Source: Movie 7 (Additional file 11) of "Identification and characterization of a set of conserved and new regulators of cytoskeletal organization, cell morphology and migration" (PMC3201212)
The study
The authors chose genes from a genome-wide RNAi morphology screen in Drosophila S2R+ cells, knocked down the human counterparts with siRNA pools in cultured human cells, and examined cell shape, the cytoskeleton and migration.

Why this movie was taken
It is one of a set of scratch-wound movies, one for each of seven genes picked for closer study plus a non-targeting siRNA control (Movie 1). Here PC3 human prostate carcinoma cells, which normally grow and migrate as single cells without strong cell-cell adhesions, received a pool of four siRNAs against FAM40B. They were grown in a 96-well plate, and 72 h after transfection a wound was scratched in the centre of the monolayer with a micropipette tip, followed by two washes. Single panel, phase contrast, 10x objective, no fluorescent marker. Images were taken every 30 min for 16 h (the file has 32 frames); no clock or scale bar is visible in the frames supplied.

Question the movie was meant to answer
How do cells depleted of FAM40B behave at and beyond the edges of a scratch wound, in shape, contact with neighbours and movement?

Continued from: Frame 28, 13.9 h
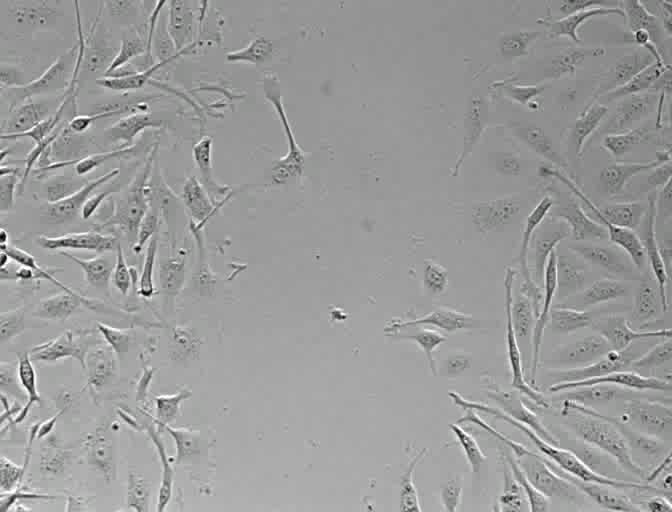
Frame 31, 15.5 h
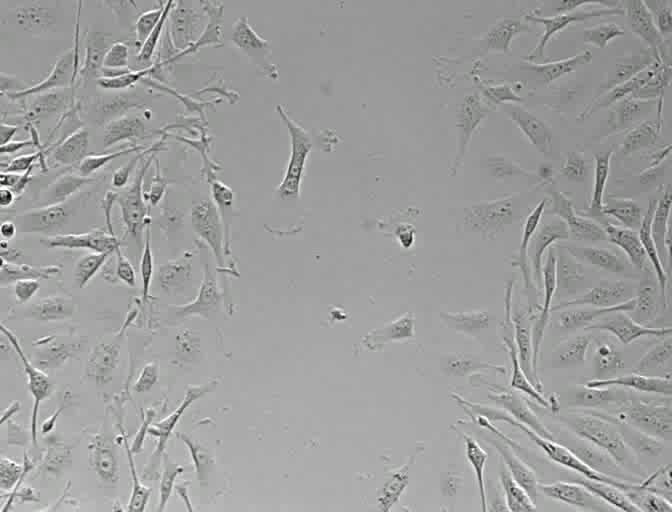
Rear release now turns protrusion into real advance for two cells on the opposite margin. The former wedge extended a ruffled front obliquely into the gap, stretched out, then drew its rear in within about half an hour, ending as a compact body close behind a thin fan. Below it, the fork-tipped pair parted: one cell withdrew its gapward process, while the other retracted its tail behind a broad ruffled front. Front adhesions probably held while contraction detached the rear.

The isolated upper left cell first spread its lower end, then pulled in its upper arm and the last tail toward its neighbour. It now has a side ruffle and an elongated body, with a beaded arc beyond its lower end that is probably a thin lamella's rim, but little net displacement.

Behind the left margin, a long process recoiled and the club-shaped cell became a spindle again. After 15.5 h the gap remains wide. Individual motility persists with poorly sustained polarity, but only the control can show whether FAM40B loss causes this.

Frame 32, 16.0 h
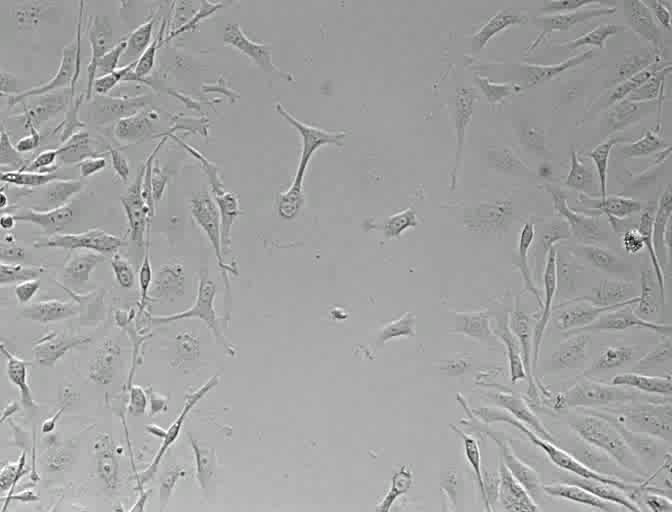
Contraction pulls several leading cells into narrow, branched shapes in this last interval, so broad fronts are lost again, although many flat cells behind them hardly change. The isolated upper left cell moves its nucleus into its lower end, leaving a thin neck to two pointed arms, one formed as its side ruffle collapsed. The neck is probably under tension between anchored ends. The beaded arc beyond the nucleus shifts onward with the body, supporting its reading as a lamella rim, but travel is along the wound.

Behind it, a flat margin cell narrows into a three-pronged form with long processes, while the uppermost left cell lengthens gapward. Opposite, the former wedge replaces its fan with narrow projections, and the lowest leading cell also loses breadth.

Deep in the opposite margin, a cell has become round and densely granular, possibly blebbing in early apoptosis, though mitotic rounding remains possible. At 16 h over half of the original cell-free area is still open; deciding whether FAM40B loss causes this requires the control.

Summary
PC3 cells enter the gap by a cycle of protrusion, adhesion, contraction and rear release. At 0 h loose margins face an almost cell-free gap, with little common polarity. From 1.5 to 4.6 h single cells open ruffled lamellae but often lose them within one or two frames, and one tail stays anchored until between 5.2 and 6.7 h. Around 6.7 h an upper left cell couples its front to its rear and moves largely free of its neighbours. From 8.3 to 13.9 h it and others alternate between broad fans, spindles and compact bodies, often travelling along the wound. By 15.5 h two opposite-margin cells have released their rears and advanced. Cell-free area falls from about 55% of the field to 31% at the end, with a quarter of it already covered by 8.3 h. Actin assembly seems competent throughout; keeping one front, and releasing the rear on time, is less reliable. These molecular steps are inferred from shape, since nothing is labelled.

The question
Cells given FAM40B siRNA range from flat to spindle-shaped, long-tailed or branched, and can change form within an hour. Contacts are loose: leading cells separate from neighbours (6.7, 11.4 and 16.0 h), sometimes trailing threads. They are motile, but polarity is poorly sustained and some movement runs along the edge (8.8, 13.9 and 16.0 h), so closure is incomplete.

In the control siRNA movie, cells also enter singly, lose fronts and round up and respread, so these traits are not specific to FAM40B loss. Control cells near the gap look more often compact or oval, with fewer long thin processes. About 26% of the control gap stays open, against 57% here. That contrast overstates the difference, because the wounds differ in width and angle: per length of margin, advance here is about one fifth less. The movie thus answers the question in part. One field each, with knockdown not shown, cannot settle causation. In endothelial cells FAM40B depletion raised stress fibres, with ROCK needed for this response, whereas in breast cancer cells it increased two-dimensional migration (PMC6276190), so effects depend on cell type.

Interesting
1. Rear release is either slow or abrupt. One cell's tail held for about 5 h, while others seemed to recoil within 30 min (8.3, 12.9 h). Adhesion turnover may be uneven. Confidence is moderate; test with fluorescent paxillin, traction force microscopy and Rho-kinase inhibition, against control siRNA and siRNA-resistant FAM40B rescue.

2. Cells become round or compact, then respread without a visible daughter; the opposite-margin wedge did so twice (11.4–13.9 h). This could mean bursts of contractility or weak adhesion rather than mitosis, and control cells do it too. Other round bodies, far behind the left margin from 12.9 h, look like cell death. Confidence is moderate for the wedge, lower in crowded regions; test with a histone marker, a myosin reporter, a death marker and faster imaging.

3. The isolated cell keeps two competing ends with its nucleus in the lower one (13.9 and 16.0 h), leaving a thin neck. From 3.6 to 16 h it still gained about a quarter of the initial gap width, but after 12.9 h its nucleus moved about three times as far along the wound as into the gap. Unresolved front–rear polarity could explain that late turn. The shape change is clear, the cause a guess; test with Rac and RhoA biosensors, a nuclear marker and single-cell tracking in control and depleted cells.

